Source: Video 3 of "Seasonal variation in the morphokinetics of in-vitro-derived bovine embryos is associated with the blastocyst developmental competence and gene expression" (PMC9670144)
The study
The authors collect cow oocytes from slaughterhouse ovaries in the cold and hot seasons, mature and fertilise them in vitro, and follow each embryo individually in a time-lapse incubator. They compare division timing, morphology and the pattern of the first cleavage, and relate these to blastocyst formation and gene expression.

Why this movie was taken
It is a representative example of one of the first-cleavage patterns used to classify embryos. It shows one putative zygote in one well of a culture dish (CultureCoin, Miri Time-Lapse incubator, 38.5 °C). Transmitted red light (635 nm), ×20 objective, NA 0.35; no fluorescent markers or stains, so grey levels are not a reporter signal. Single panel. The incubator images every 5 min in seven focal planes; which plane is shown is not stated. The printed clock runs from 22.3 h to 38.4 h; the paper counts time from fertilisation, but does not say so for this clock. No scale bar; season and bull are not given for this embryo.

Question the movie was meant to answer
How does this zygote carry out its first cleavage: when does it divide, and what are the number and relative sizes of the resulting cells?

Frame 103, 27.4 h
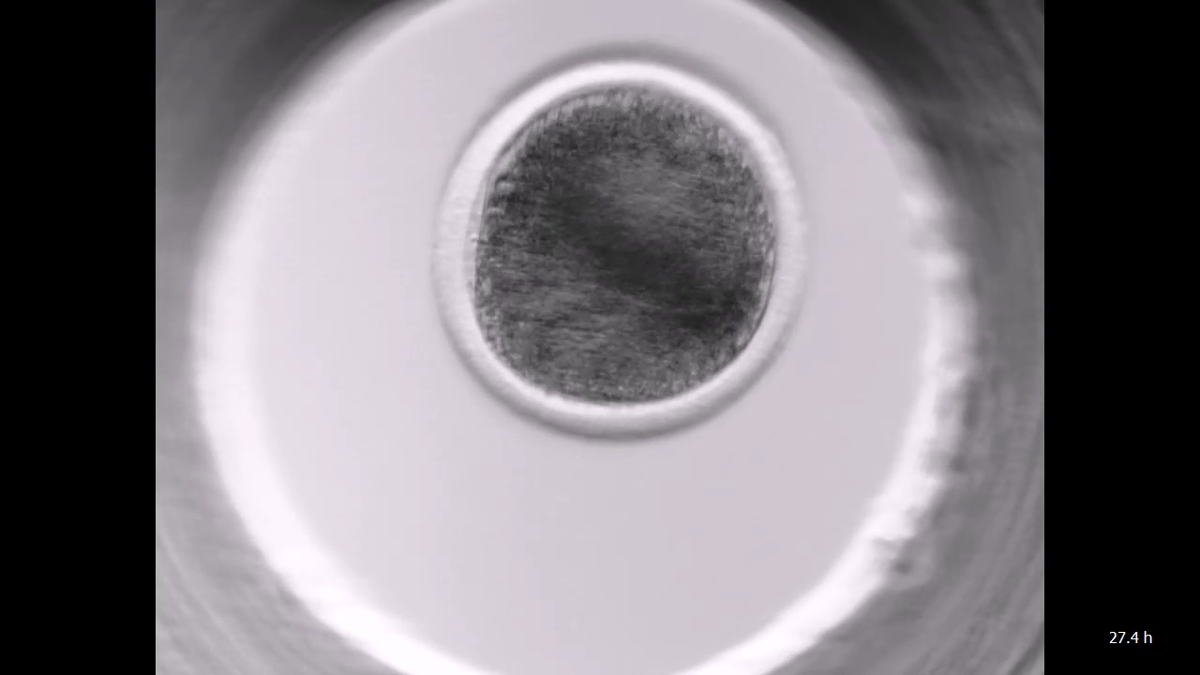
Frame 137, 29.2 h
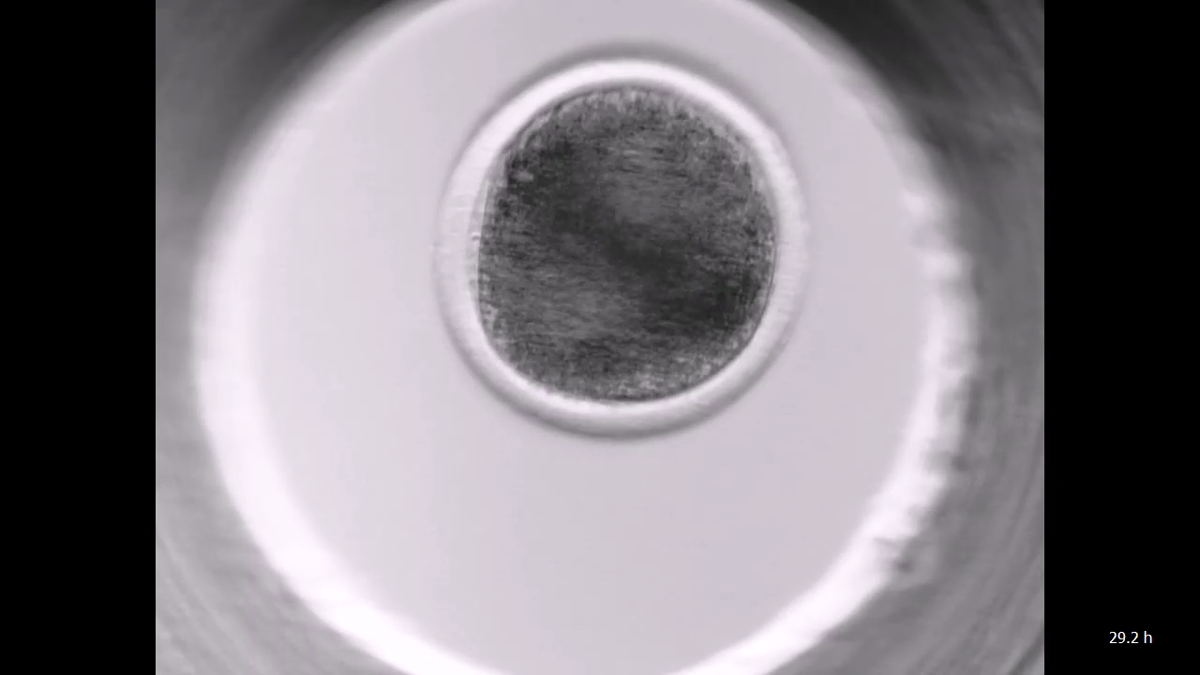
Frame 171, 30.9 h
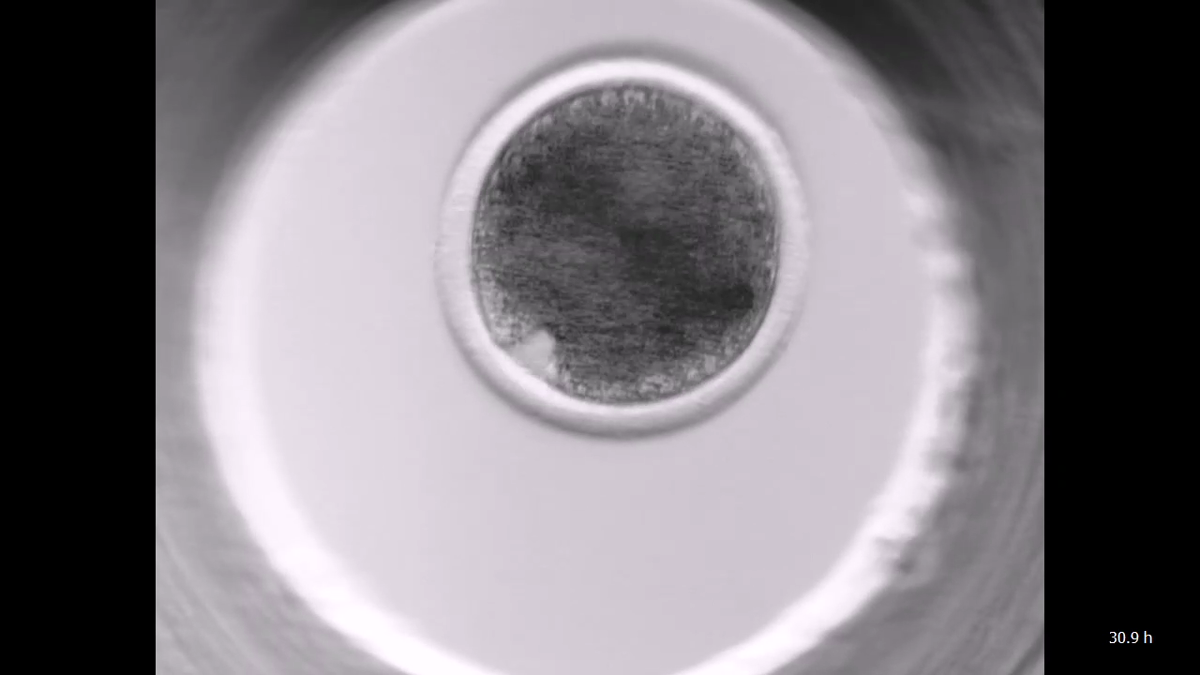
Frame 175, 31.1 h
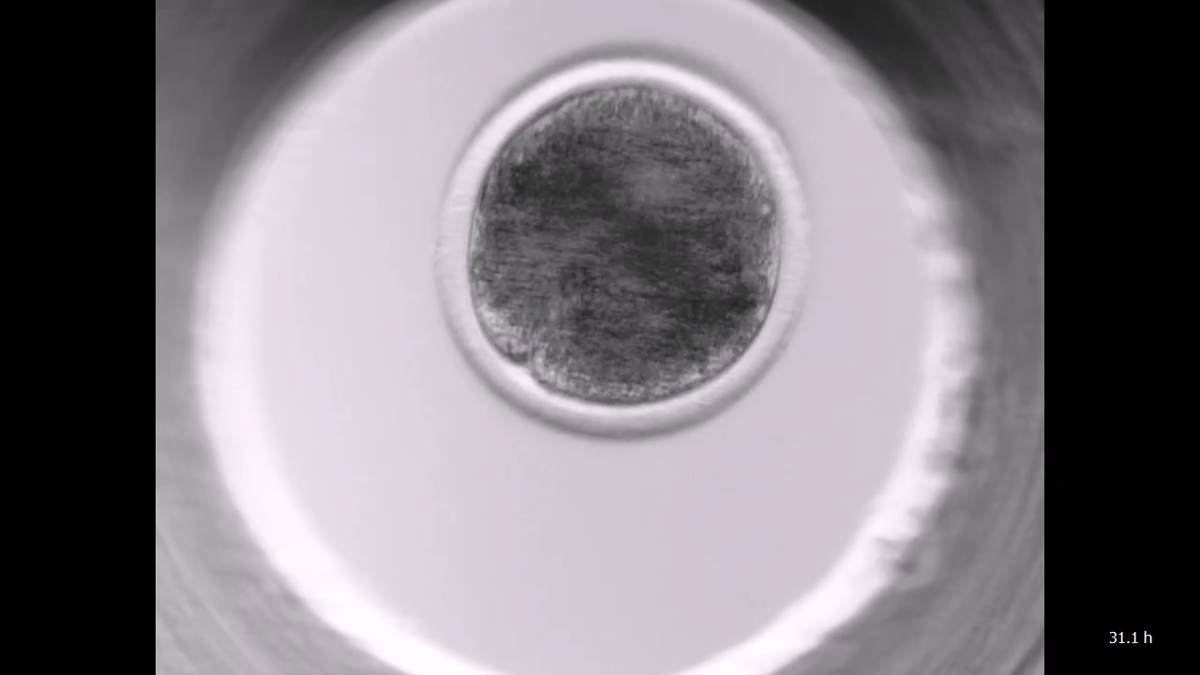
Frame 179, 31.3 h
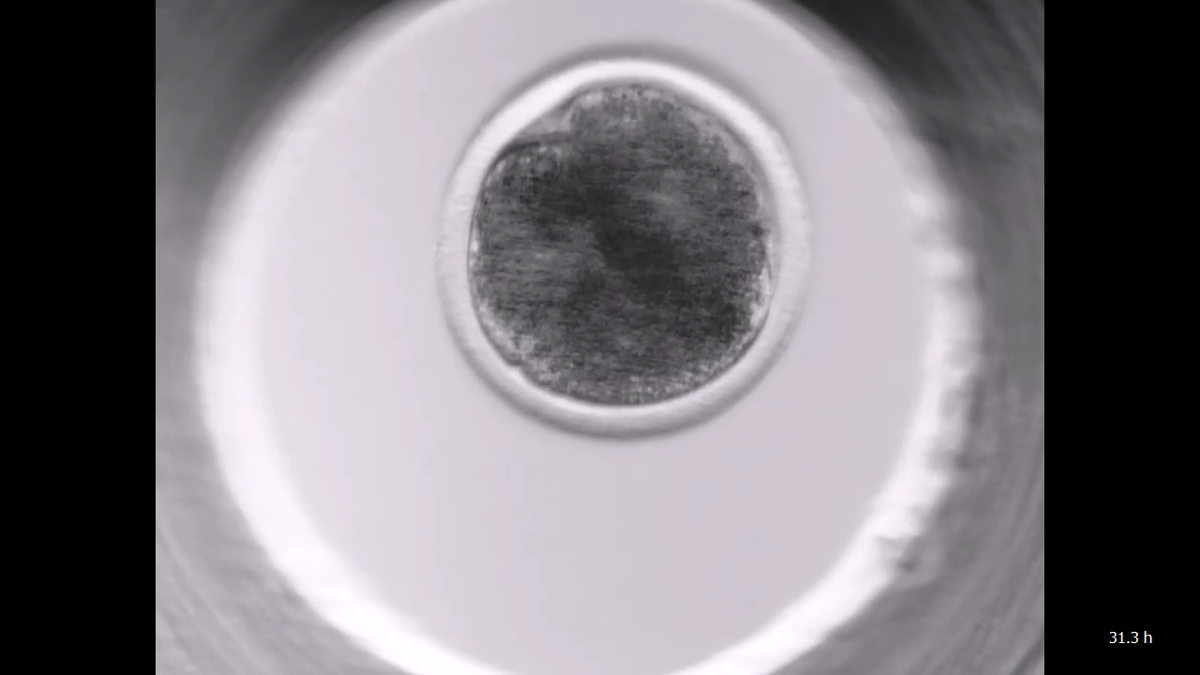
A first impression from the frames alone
Dense cytoplasm reaches the cortex at two of the three future furrow sites before they indent. Seen: the belt ends in a dense patch near the cortex by 27.0-27.4 h and in a second one under the flattened upper flank by 29.0 h. At 30.9 h the first patch is a compact dark spot at the margin. The upper notch (31.2-31.3 h) and third notch (31.4-31.5 h) then open at or very close to these two patches. The first notch (30.8 h) opens in pale cytoplasm with no patch. Known: furrows form where astral or spindle microtubules focus RhoA activity, normally after anaphase. Inference: a cytoplasmic boundary set up hours earlier may bias two furrows, or the same microtubule layout may shape both, while the first furrow arises differently. One embryo and one plane cannot exclude coincidence.

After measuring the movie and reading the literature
Dark cytoplasm lies near two later furrows
In one cow embryo that splits straight into three cells, a dark band of cytoplasm ends near, but not at, the places where two of the three furrows later open, and across five embryos such a match is no commoner than chance would give.

The test that matters most came out against a general rule. Across the five embryos in this paper's movies, the dark-belt axis lies no closer to the furrow line than chance (p = 0.31; the other four alone p = 0.39). What remains is one embryo, two of three furrows.

That embryo goes from one cell to three within about half an hour. A dark belt crosses the undivided cell. Its two outer ends sit at about 134 and 326-332 degrees from 27.0 to 30.8 h and its axis is steady for about six hours. The first furrow opens at 230 degrees, 96 degrees from either end. The other two follow at 118 and 348 degrees, each 16 degrees from an end. The first reader's description of a dense patch near two of three future furrows is therefore right in outline.

It is too strong in detail. Before 24 h the peaks were 52-54 degrees from the later furrows. As the notches open the patches are 24-28 degrees to the side, and by eye the right spot lies beneath the third notch. Random furrows would cover both patches this well 4.3% of the time, before allowing for choosing two of three; all three together are ordinary (p = 0.30).

Elsewhere, 1 of 4 movies clearly repeats it: in the reverse-cleaving embryo the furrow line is 6 degrees from the belt. The asynchronous embryo is 16 degrees off with a very weak belt; the synchronous and unequal embryos are 75 and 68 degrees off. The two strongest belts do both match, but that grouping was noticed afterwards. Darkness at 11 furrow ends gives p = 0.04, 0.012 or 0.51 depending on depth, and the intended positive control was mixed.

Two readings are nearly level. Either the internal layout that left dense cytoplasm between two pale regions also set a plane for two notches, or the match is coincidence. The cause is untested: nothing is stained, one of seven planes is shown, and no other movie shows a three-way first cleavage. Nothing supports the denser cytoplasm itself guiding a furrow, and the first furrow speaks against it.

The nearest paper opened ties first furrow position to the male pronucleus in primates and reviews pronuclear orientation as a predictor in mouse. New here is only an unstained hint in one cow zygote. Figure 3A of the source appears to show this embryo with its belt, uncommented; Figures 1 and 2 and the supplement add nothing.

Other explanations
(1) Coincidence plus choice of two furrows out of three: about 42%. For: axis test over five embryos p = 0.31; mean distance of all three p = 0.30; the Video 4 main furrow lies in one of the palest sectors (percentile 0.03-0.04). Against: 2 of 2 strong belts lie within 6 deg of a furrow line; pooled darkness at 11 furrow ends p = 0.04 and 0.012 in outer annuli (but 0.51 in the inner, and several choices tried).
(2) The dense boundary itself biases furrow position: about 5%. For: it precedes the furrows. Against: notches beside the patches, first furrow without one, no perturbation.
(3) Optical overlap, thickness or cell roll: about 8%. For: one plane of seven; peaks turned by about 30-35 deg between 22.3 and 27 h. Against: positions stable for hours afterwards. Cannot be excluded without the other planes.

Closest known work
Nearest: PMC6814755 (opened at passages): primate zygotes; furrow starts at the cortex nearest the last position of the male pronucleus, and it reviews mouse work in which pronuclear orientation was the best predictor of the first cleavage plane, while other mouse work disputes fixed axes. Same: an earlier internal layout foretells the furrow. Left as new: only that unstained dense cytoplasm lay near two of three furrows in one directly cleaving cow zygote.
PMC12339001 (opened at passages): mouse zygote mitochondria ring the spindle and are cut by the furrow; Drp1 loss clumps them and several furrows form between chromosome sets. Differs: stained, perturbed, no cortical patch hours ahead in the passages read.
PMC8563290 (opened at passages): bovine zygote with separate spindles and several furrows; no cytoplasmic belt in the passages.
PMC9528162 (opened at passages): bovine multipolar zygotic division; no organelle predictor in the passages.
PMC9604948 (opened at passages): same group, same classes; none found.
PMC3749163 (abstract only): mitochondria recruited to the furrow after anaphase in HeLa.

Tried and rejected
Duplicate frames removed. Darkness percentile at 11 furrow ends, late window: p = 0.04 (0.60-0.85 R), 0.012 (0.75-0.92 R), 0.51 (0.3-0.6 R); early window p = 0.19, 0.08, 0.27. After furrowing, meant as a positive control: p = 0.06 in the inner annulus, 0.78 and 0.96 in the outer ones because the notch itself is bright; so this test has limited power and its positive and negative results both carry little weight. The percentiles also conflict: Video 1, which fails on axis, scores 0.89 and 0.69 in the outermost annulus; Video 5 scores 0.60 and 0.98; the main movie's first furrow, 0.68 there, is not specially pale. Axis test: p = 0.31-0.46 across embryos in late and early windows. Furrow detection was noisy in Videos 2, 4 and 5; some ends were set by eye from checks. Automatic tracking of the lower pale zone jumped to the rim and was dropped.

